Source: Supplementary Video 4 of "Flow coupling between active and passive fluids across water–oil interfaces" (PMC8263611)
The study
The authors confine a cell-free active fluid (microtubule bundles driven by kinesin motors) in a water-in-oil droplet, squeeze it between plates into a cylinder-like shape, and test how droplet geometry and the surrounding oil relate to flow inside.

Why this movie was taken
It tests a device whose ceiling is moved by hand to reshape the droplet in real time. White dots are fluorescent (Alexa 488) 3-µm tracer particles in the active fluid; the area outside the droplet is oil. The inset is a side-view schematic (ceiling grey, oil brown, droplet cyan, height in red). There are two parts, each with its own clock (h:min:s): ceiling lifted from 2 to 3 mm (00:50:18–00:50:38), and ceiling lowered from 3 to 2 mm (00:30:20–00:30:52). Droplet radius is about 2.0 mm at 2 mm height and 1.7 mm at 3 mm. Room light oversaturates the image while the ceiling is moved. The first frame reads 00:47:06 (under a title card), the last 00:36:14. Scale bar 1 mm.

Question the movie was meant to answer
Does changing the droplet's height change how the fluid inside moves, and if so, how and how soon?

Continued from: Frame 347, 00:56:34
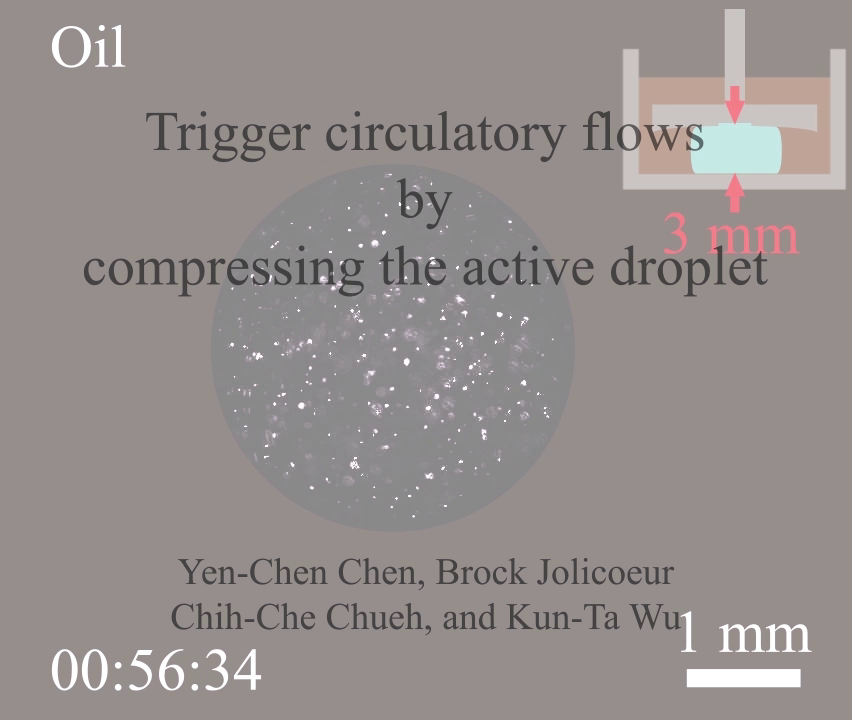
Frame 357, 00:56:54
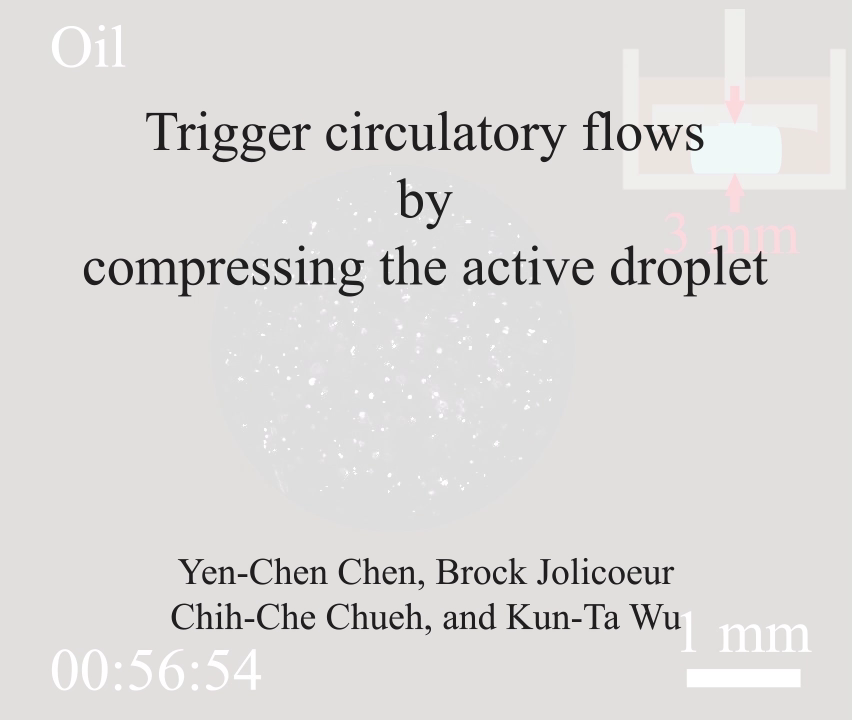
The active fluid shows no droplet-wide circulation in these last 20 seconds at 3 mm. Net drift around the rim is close to zero, although tracers still move at about 11 µm/s locally, so the kinesin motors are probably still sliding bundles more than six minutes after the lift. The out-of-focus tracers fade because the title covers them, not because they settle.

The lift alone cannot fully separate shape from handling or ageing, since the loss of steady circulation came after both a disturbance and about 50 minutes of ATP use. Unchanged or slightly higher local speed argues against ageing, but not against disruption of the bundles by handling. The compression test makes the opposite change at an earlier clock time, so it cannot be this tall droplet being pressed back. If lowering the ceiling starts a circulation that lasts, neither fuel depletion nor handling would easily explain both results, and geometry would become the stronger cause.

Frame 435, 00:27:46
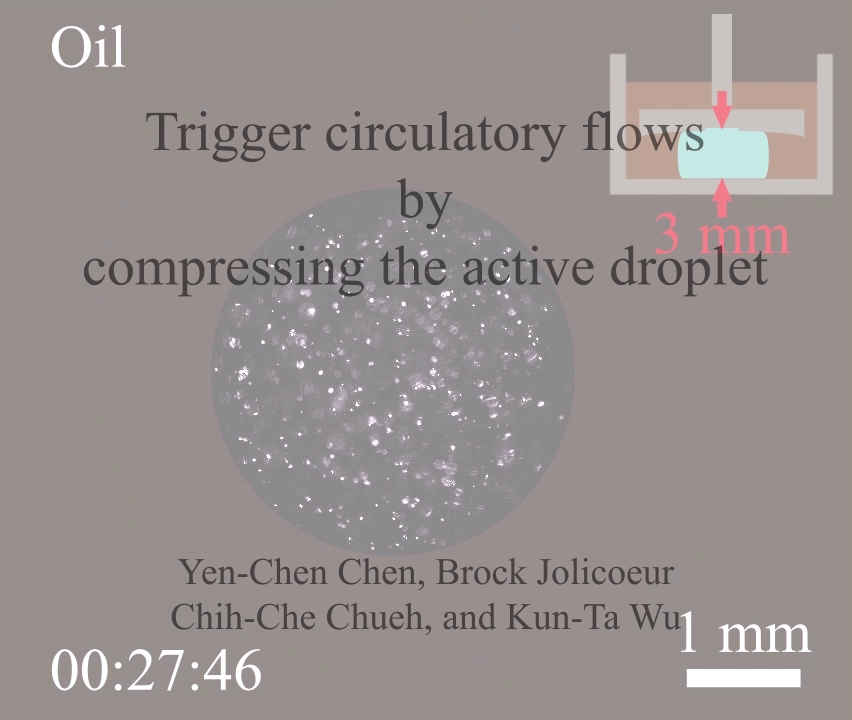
The active fluid is again confined in a 3-mm-tall droplet, but now as the starting state, about two and a half minutes before the ceiling is lowered. The clock has jumped back, so the new tracer pattern says nothing about flow since the last part. In the few views before 00:27:46, tracers already move at about 9 µm/s, but their drift around the rim averages to zero. The motors are probably on, then, and the bundles not yet agreed on a direction.

Sharp and blurred tracers are spread across a region about 1.6 mm in radius, close to the expected 1.7 mm, with no large cleared zone. That fits a fluid stirred through its depth.

The clocks would allow this to be the same droplet, compressed first and lifted later, or a different one. In either case, this tall interval is the baseline against which any circulation after compression must be judged.

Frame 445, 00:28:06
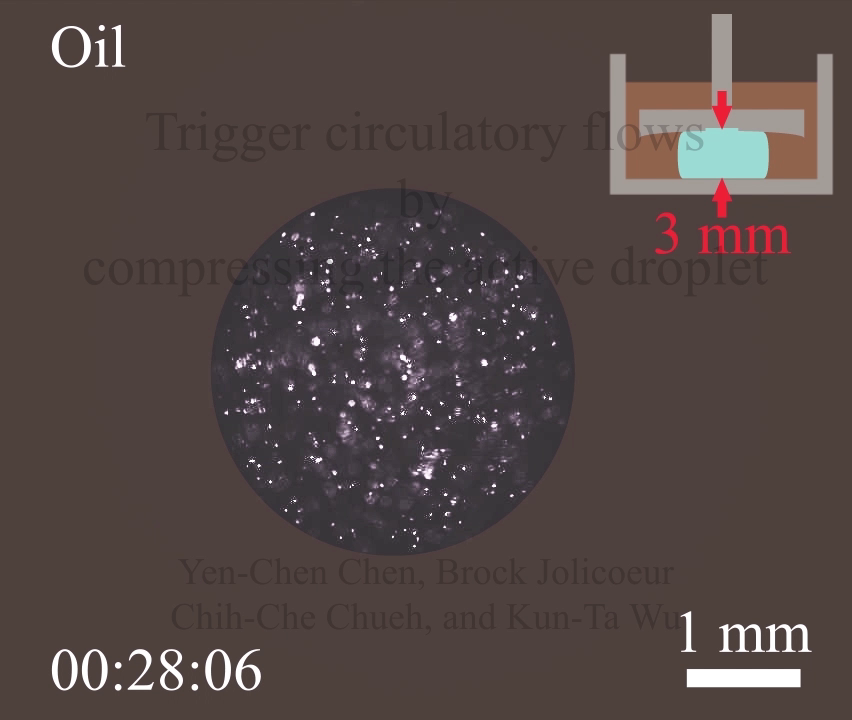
The motors are already stirring the 3-mm droplet before compression, so this baseline is an active state and not a resting one. Local flow averages about 10 µm/s with the schematic height unchanged, which suits kinesin sliding microtubules in the bundles and is much too fast for 3-µm beads diffusing.

The flow is not organised droplet-wide. Net drift around the rim is only 2–3 µm/s and local currents point in many directions, a bias too small to tell from the chance average of a few wandering currents. If circulation appears after lowering, the motors will not have had to switch on; their existing stresses will probably have become better aligned. A network still maturing at this earlier clock time is another explanation, so whether any order appears before the ceiling moves will matter as much as how soon it follows. The tracers look clearer only because the title is fading.

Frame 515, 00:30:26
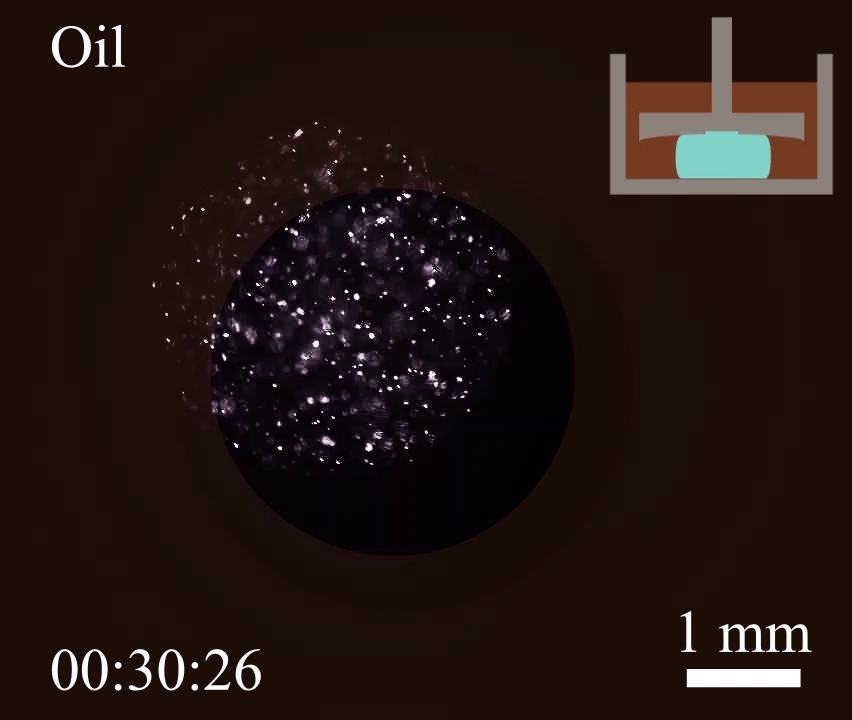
The tall droplet begins to circulate before the ceiling touches it, and is then dragged sideways as the lowering starts. Until about 00:29:00 drift around the rim wavers in direction. It then leans counterclockwise, and from about 00:29:26 to 00:30:18 it runs at about 7–8 µm/s along most of the rim, strongest on one flank. Local speed stays near 10 µm/s, so the motors have not become much stronger; their bundles have probably lined up, either as the young network matured or by a passing fluctuation. A circulation seen after compression therefore cannot be credited to compression alone.

Between 00:30:22 and 00:30:26 the whole population shifts by about 0.7–0.8 mm, roughly 200 µm/s, which points to dragging or a nudged chamber, as during the lift. The active fluid stays together, with none visibly scattered into the oil. Its region is still about 3.0–3.2 mm across, as expected, because the schematic ceiling has descended only slightly.

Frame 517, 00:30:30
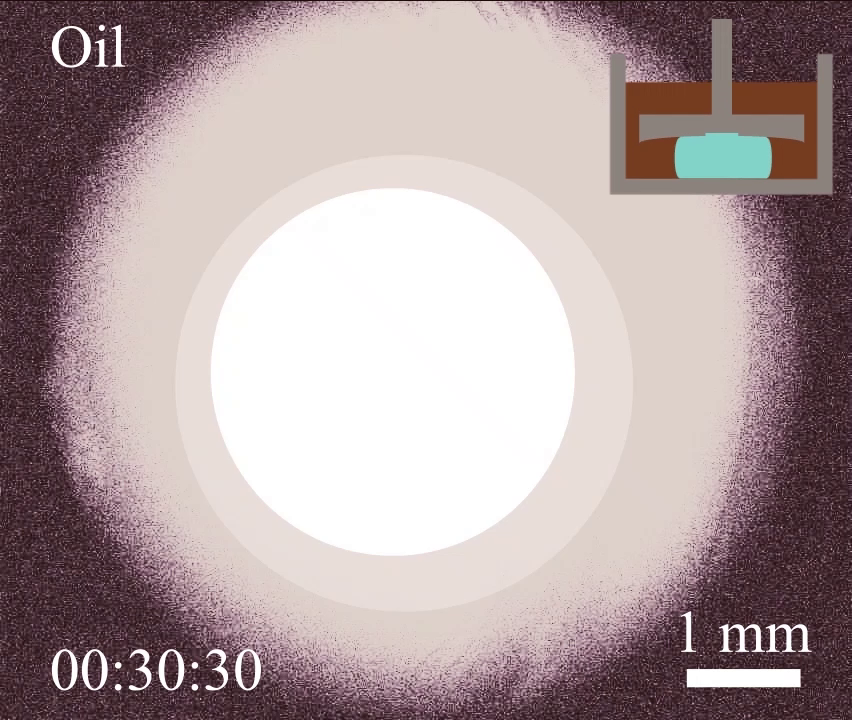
The ceiling is still pressing the droplet shorter and wider, but room light now swamps the tracers, so these four seconds say nothing about the active flow. Their disappearance does not mean that motion stopped or that fluid was lost. Only the schematic shows progress: the ceiling sits slightly lower and the droplet is slightly broader. The two sharp circles are the fixed masks, with radii near the 1.7 and 2.0 mm expected before and after compression, so they do not show the droplet spreading.

Widening by about 0.3 mm over the 32-second compression means the rim moves outward at roughly 10 µm/s on average, similar to typical kinesin-driven flow. Squeezing therefore probably stretches the microtubule network sideways and may tilt bundles toward the horizontal plane, which could later help them align along the rim. That is a guess, since no bundles are visible. Symmetric squeezing favours neither direction of rotation, so lasting circulation afterwards would still need the motors.

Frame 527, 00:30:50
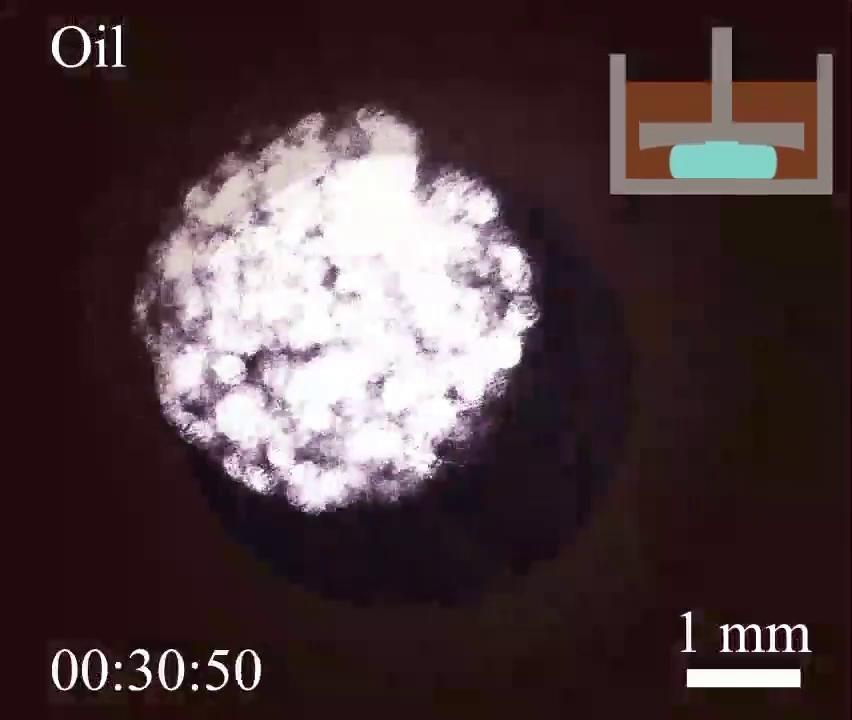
The active fluid has come through nearly the whole squeeze as one intact body, but two seconds before the lowering ends it is still displaced and not yet a settled test of the new shape. When the tracers reappear at 00:30:50 they remain together, about 0.9 mm off the fixed circle's centre, and none is visibly scattered into the oil. The motors therefore still face a fluid that handling has pushed aside.

The tracers fill a region about 3.5 mm across, up from 3.0–3.2 mm. Some of that may be real spreading toward the expected 4 mm, but every tracer is now a swollen, defocused disc, and this blur could account for much of the gain.

The room light dims before the tracers return, and the curved streaks seen then are probably optical, not aligned bundles or rim flow. Squeezing may already be reorienting the microtubule network, but circulation cannot be judged until the droplet recentres.

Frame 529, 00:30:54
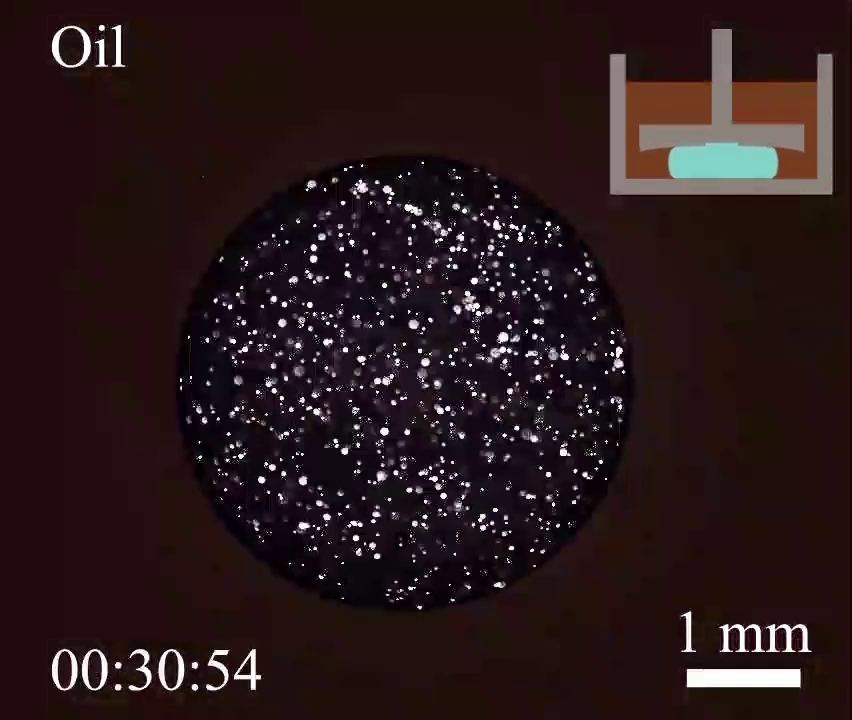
The active fluid now sits in its shorter, wider confinement two seconds after the lowering ends, so its flow can be judged again from here. The tracers are recentred and reach a radius of about 1.95 mm, against roughly 1.6 mm before compression. That is about 1.5 times the projected area, as expected if the same volume has lost a third of its height. This supports real spreading without leakage, although the fixed circle's display mask could hide faint tracers beyond it. The swollen discs were therefore mostly optical, as they have become small and sharp again within four seconds.

Sharp and dimmer tracers remain mixed throughout, so squeezing did not visibly separate or clump the fluid. The motors now act where height roughly equals radius, a shape that probably favours bundles aligning along the rim. One settled view cannot show rotation. Because the fluid was already turning counterclockwise just before the squeeze, the test is whether circulation holds for minutes at this height, well beyond any residual flow and beyond the wavering seen at 3 mm.

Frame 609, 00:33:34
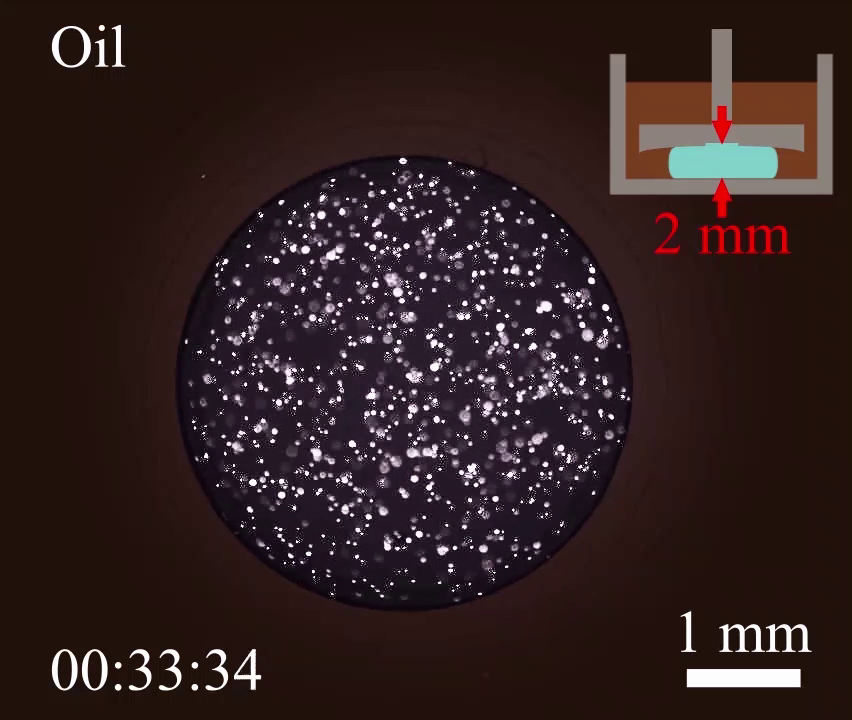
The flattened droplet circulates as one body from the first readable seconds after the ceiling stops. Between 00:30:54 and 00:31:02 tracers in the outer part already move counterclockwise at about 7 µm/s, and they keep doing so at 7–8 µm/s for almost three minutes, around the whole rim. Residual flow from handling should have died within seconds, leaving kinesin sliding of microtubule bundles as the likely driver. For much of this time the inner fluid turns the same way more slowly.

Local speed is still about 10 µm/s, as at 3 mm, so the change lies in organisation. The sense of rotation matches that of the minute before the squeeze, so lowering may have preserved and steadied an existing swirl instead of starting one. The steadiness is new: the rim does not reverse or stall as it did earlier at 3 mm. Bundles aligned along the rim, adding their stresses, would explain that, but none is visible.

Tracers still fill a radius of about 1.95 mm, which means the new shape holds with no visible leakage.

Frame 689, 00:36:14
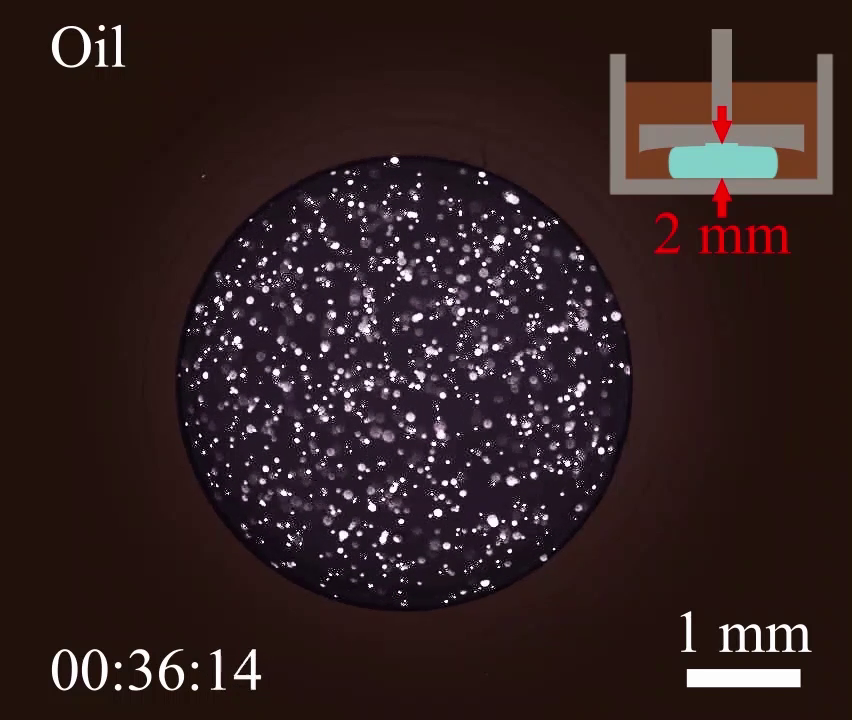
The circulation persists to the end of the recording, nearly five and a half minutes after the squeeze stops. Tracers near the rim still move counterclockwise at about 7 µm/s around the whole droplet, with no reversal, so ATP is probably still fuelling kinesin sliding of the bundles. This steadiness is what the 3-mm state lacked.

The interior has changed. The inner half no longer follows the rim and drifts slowly the other way, at about 2–4 µm/s. The swirl may now be an outer ring of aligned flow around a weaker, disordered or displaced core, which fits the idea that order is imposed from the boundary. Tracers at several depths overlap here, so a flow that differs with height could also contribute.

A loose cluster near the middle at 00:33:58 has dispersed by 00:34:30, and sharp and blurred tracers stay mixed. The droplet therefore circulates and stirs itself at once: the rim carries fluid around while local currents pull neighbours apart.

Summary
The active fluid is a cell-free cytoskeleton. In such fluids, kinesin clusters burn ATP to slide antiparallel microtubules, so bundles extend, buckle and stir the water. Confinement can align bundles along the boundary, adding their stresses into one circulation, while the oil resists and shares the motion.

At 2 mm (00:47:06–00:50:14) the droplet held a steady counterclockwise circulation, about 5–7 µm/s in its outer part, with local flow near 9 µm/s. The lift (00:50:18–00:50:38) displaced and defocused the fluid, which recentred as a narrower body about 1.6 mm in radius. Circulation was gone in the first readable seconds, though local flow stayed at 10–12 µm/s. A weaker clockwise drift then came and went, with one brief strong swirl near 00:56:05, and had faded by 00:56:54.

The compression recording starts earlier on the clock, at 3 mm, with active but unorganised flow. A counterclockwise drift built up from about 00:29:00. Lowering (00:30:20–00:30:52) carried the fluid sideways by 0.7–0.9 mm. By 00:30:54 it had recentred and spread to about 1.95 mm, and it circulated counterclockwise at 7–8 µm/s around the rim until 00:36:14, while its core later lagged and drifted slightly backwards.

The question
Yes: height changes how the flow is organised, much more than how fast it is. At 2 mm in both recordings, the rim moved one way for as long as it was watched. At 3 mm the same average speed, or slightly more, produced currents that mostly cancelled or kept changing direction.

After the lift, the response was complete within the handling itself: circulation was already lost in the first 8–16 seconds of clear view, under 40 seconds after the ceiling began to move. After lowering, circulation was present within seconds. However, it had already run in the same direction for about 50 seconds before the ceiling moved. This recording therefore shows that the flatter shape sustains a steady circulation, but does not prove that lowering started it, as the authors' title says. Room light and sideways displacement hide the flow during both moves, so the exact moment of change cannot be seen.

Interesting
1. Losing circulation is a loss of coordination, not of motor power, because local speed did not fall. I am sure of the flow but not of the bundles, which are unlabelled. Image labelled bundles at both heights and compare their alignment along the rim.

2. The tall droplet can circulate briefly, in either direction: clockwise after the lift and counterclockwise before the squeeze. Three millimetres may therefore lie near a threshold where swirls form but are not held. I am moderately sure, since the clockwise burst lasted only about 16 seconds. Record longer at several heights, without handling, and measure how long each swirl survives and how often it reverses.

3. The counterclockwise swirl before the squeeze matches the one after it, so compression may lock in whichever direction the fluid already has. This is a guess from one droplet. Squeeze droplets caught turning clockwise, counterclockwise or not at all, and add sideways moves without a height change as a handling control.

